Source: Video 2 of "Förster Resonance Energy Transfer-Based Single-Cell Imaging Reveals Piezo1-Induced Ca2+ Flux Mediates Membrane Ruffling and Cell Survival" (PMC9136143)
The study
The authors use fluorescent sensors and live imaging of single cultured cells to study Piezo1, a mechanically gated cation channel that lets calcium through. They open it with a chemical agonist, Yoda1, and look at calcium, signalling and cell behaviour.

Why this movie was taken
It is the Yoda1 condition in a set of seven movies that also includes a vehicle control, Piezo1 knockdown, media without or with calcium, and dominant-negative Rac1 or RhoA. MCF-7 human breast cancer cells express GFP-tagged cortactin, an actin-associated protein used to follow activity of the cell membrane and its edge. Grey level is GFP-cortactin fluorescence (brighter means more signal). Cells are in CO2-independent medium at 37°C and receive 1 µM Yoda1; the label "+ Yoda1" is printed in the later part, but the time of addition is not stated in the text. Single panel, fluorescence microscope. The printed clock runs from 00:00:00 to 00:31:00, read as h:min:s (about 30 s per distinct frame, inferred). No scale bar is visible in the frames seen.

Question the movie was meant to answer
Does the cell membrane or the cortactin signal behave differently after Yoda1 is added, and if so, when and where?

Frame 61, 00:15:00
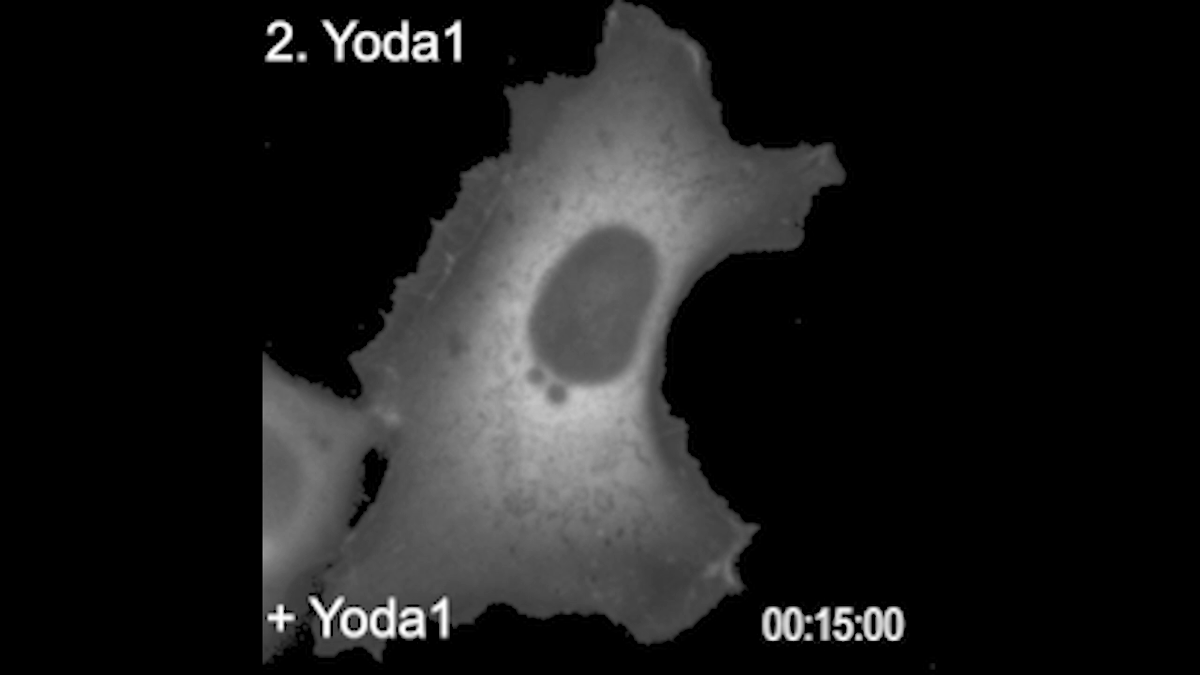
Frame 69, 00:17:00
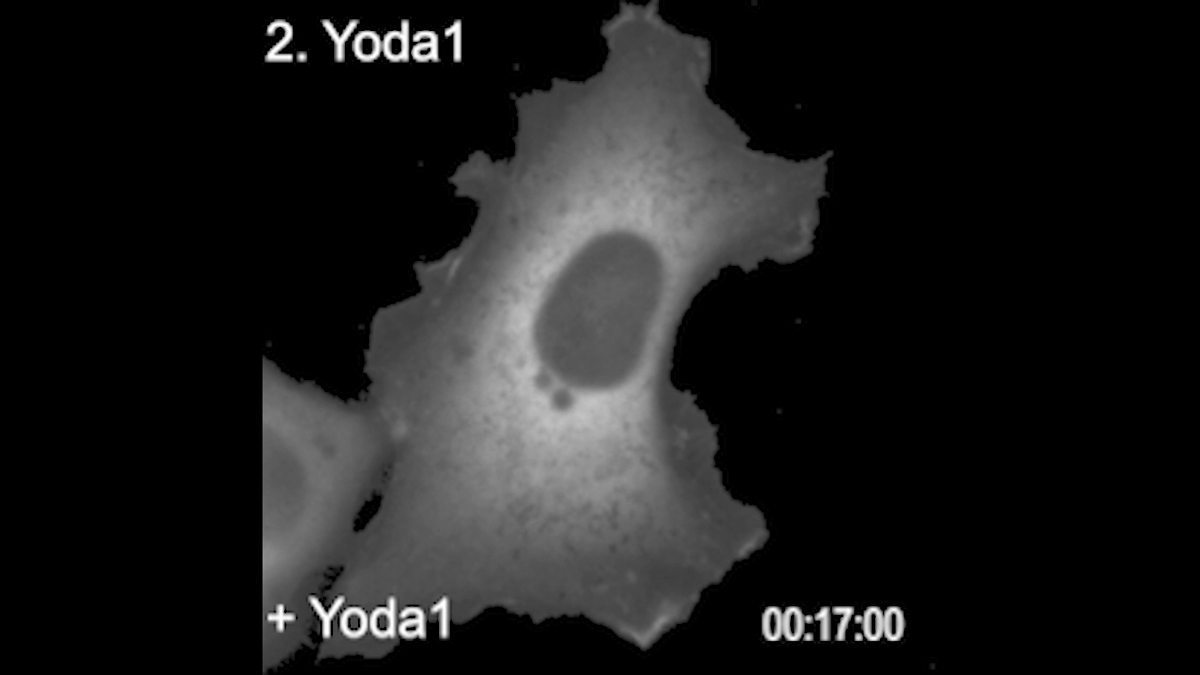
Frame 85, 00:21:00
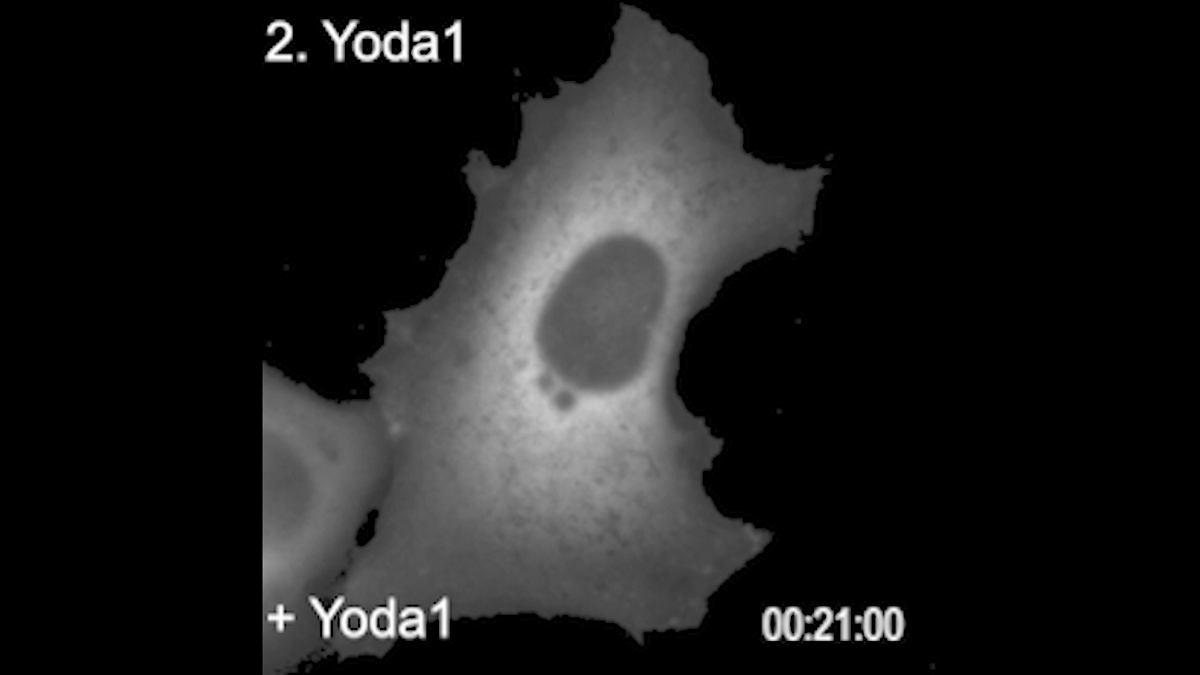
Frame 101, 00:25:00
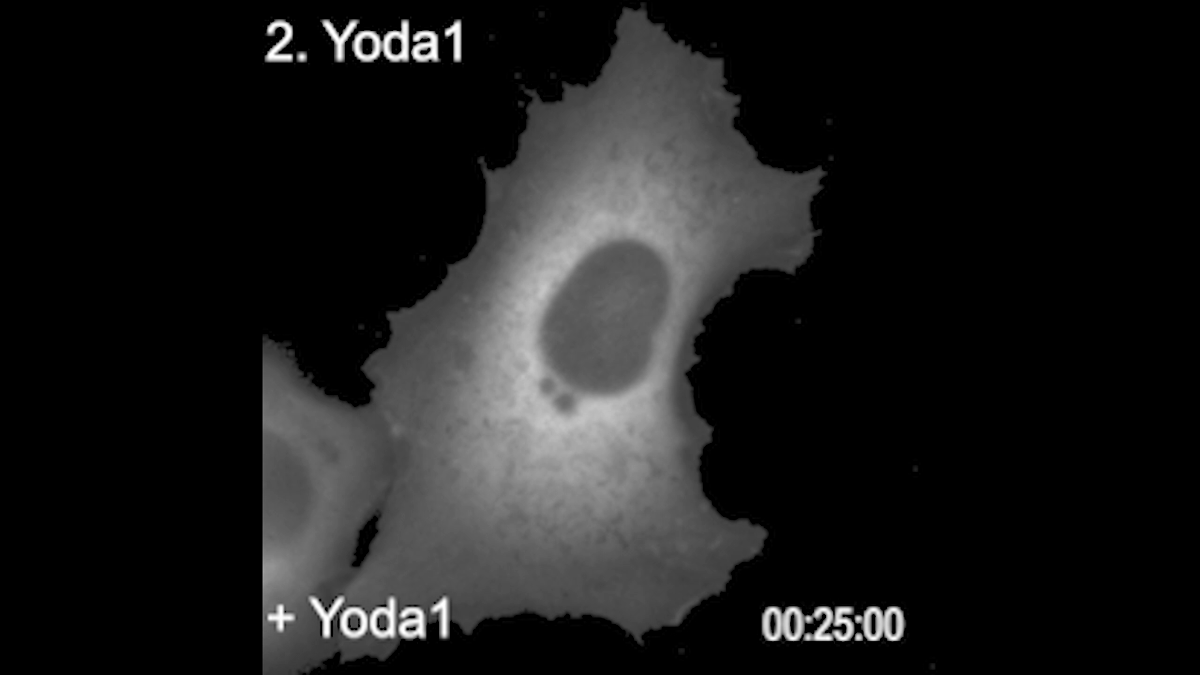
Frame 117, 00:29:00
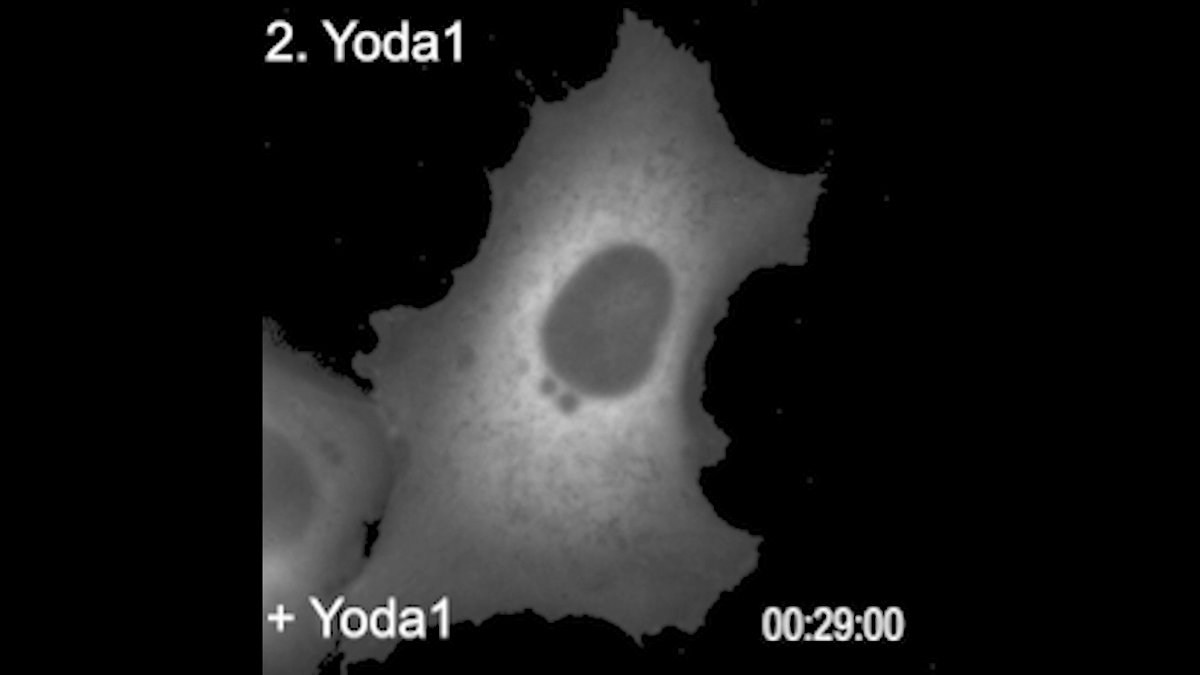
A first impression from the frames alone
Cortactin activity seems to travel sideways along the edge. The frames show bright cortactin at the lowest tip at 00:16:30-00:17:00, at the upper tip of the same corner at 00:17:30, along the flank from that tip to the concave sheet at 00:18:30, and highest on the concave sheet at 00:19:00. The notes treat these as separate local bursts, but their order fits one patch moving along the membrane. Later, a streak on the concave side at 00:26:30 is followed by a rim at the corner at 00:27:00, possibly the reverse direction. Lateral actin waves are known in other cells as excitable Rac1-actin behaviour. If real here, a bath-applied Piezo1 agonist would be putting the edge into an excitable state, not simply raising protrusion everywhere. Independent bursts that fall in sequence by chance remain possible, because an earlier patch at 00:16:00 on the concave side does not fit the order.

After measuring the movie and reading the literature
Cell-edge ruffles run sideways, both ways
In one breast cancer cell given a Piezo1-opening drug, two bright folds at one corner moved sideways along the cell edge in opposite directions, while several other folds there stayed in place, so it was not one patch circling the corner.

Limits first. This is one cell with two clear runs. No companion movie shows a proven run, the calcium-free movie was not opened, and no test here addresses cause or excitability.

After Yoda1 a quiet edge starts to ruffle. The question was whether bright cortactin at the lower right corner flickers in place or moves along the membrane. Both happen. An unrolled-outline kymograph shows two clear slanted bands. One starts near the corner's upper point at 14:00 and reaches the lowest tip by 17:00, about 18 um in 3 min. The other starts at the upper point at about 16:30 and runs up the flank until 19:00, about 8 um in 2 min by centroid (scale inferred). A third band is not significant, and at least four other corner events stay in place.

The first reader joined the end of the downward run to the start of the upward one. They overlap in time, so it was not one patch. The supposed destination on the concave side was already lit at 15:30. The reverse trip at 26:00-27:00 is separate stationary flashes.

The outline, measured apart from brightness within the cell, agrees: retraction is ordered in both runs (rho 0.98, p 0.0004; -0.91, p 0.008), and advance is ordered in the downward run (0.90, p 0.002). Against this, advance is not ordered in the upward run (-0.06), so that run could be a sheet peeling back from one end. Folds brighten about a minute after advance and shortly before retreat. Windows were chosen after inspection, so p values are optimistic; the best line in the whole-outline search is only p 0.04 against time jitter.

Specificity is weak. The calcium-medium cell passes on line count but not on best line; the RhoA-mutant cell is borderline. The Rac1-mutant cell has no lines above threshold and the Piezo1-knockdown cell fails against jitter, but the control cell passes every shuffle comparison, at about a quarter of the strength.

The paper reports more ruffling after Yoda1 and maps high activity at this corner in Fig 8C, without sideways travel in what I read. Protrusions travelling along the perimeter, in either direction, are already known and modelled (related). Another study finds Yoda1 suppresses EGF ruffles in A431 cells.

My reading: probably real sideways spread of ruffling and retraction in this cell, a new setting for a known behaviour. A Piezo1-driven excitable edge remains a suggestion.

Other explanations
(a) Independent bursts in sequence by chance: about 15% for the two main runs; it is the better account of the late f104-112 event and of the tip-to-corner link.

(b) Geometry or peeling: a sheet retracting progressively from one end, or a straight fold sweeping across a slanted edge. About 40% as a contributor, and as good as a wave for the up run, where retraction is ordered (rho -0.91) but advance is not (rho -0.06). In the down run the advance zone ahead (rho 0.90) argues against peeling alone.

(c) Drift, focus, splicing or bleaching: under 5%; frames are regular pairs, and runs in opposite directions overlap in time.

(d) General Rac-driven ruffling, not a Piezo1-specific state: cannot be separated; no growth-factor or active-Rac comparison is in the set. The movies cannot reject it.

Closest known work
Nearest opened: PMC3914813, an excitable-actin model that reviews protrusions travelling along the perimeter, lateral membrane waves (Doebereiner 2006) and bulges that split and travel laterally in different directions in a range of cell types (Machacek and Danuser 'V-state'). Same: bidirectional sideways travel. Left as new: only that two such runs occur in a Yoda1-treated MCF-7 cell with cortactin in the folds.

PMC6413885 (opened): excitable networks whose laterally travelling waves shape protrusions; no Piezo1.
PMC8942371 (opened): Rac1 in HT1080 protrusion-retraction cycles; no lateral waves in the passages read.
PMC9012786 (opened): Yoda1 INHIBITS EGF-induced ruffles and Rac1 in A431 cells; speaks against a general rule.
PMC7380942 (abstract only): propagating RhoGTPase waves. PMC5428229 (abstract only): STIM1/ORAI1 in cortactin-rich ruffles.
Searches 23 and 37 returned no Piezo1-driven lateral waves; this is not proof of absence.

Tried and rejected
Top-hat kymograph was dominated by stationary thin tips; replaced. Call-25 down-run rank tests wrapped the contour index and mixed runs; redone in a check. Fold/edge lag in a check returned NaN; redone in a check. Single-path claim and late reverse event rejected.

Mean fold rise was not used to compare conditions: Video1 also rose (0.11 to 0.34), and Video3/6 values include text-mask edges. Video5's edge-velocity map has horizontal stripes that look like segmentation jumps, so it was not scored.

Needed but not run: Video4; the ordering test on companion movies; a comparison with untreated or growth-factor ruffles; faster imaging; a Rac1 sensor; many cells. The last three cannot come from these files.

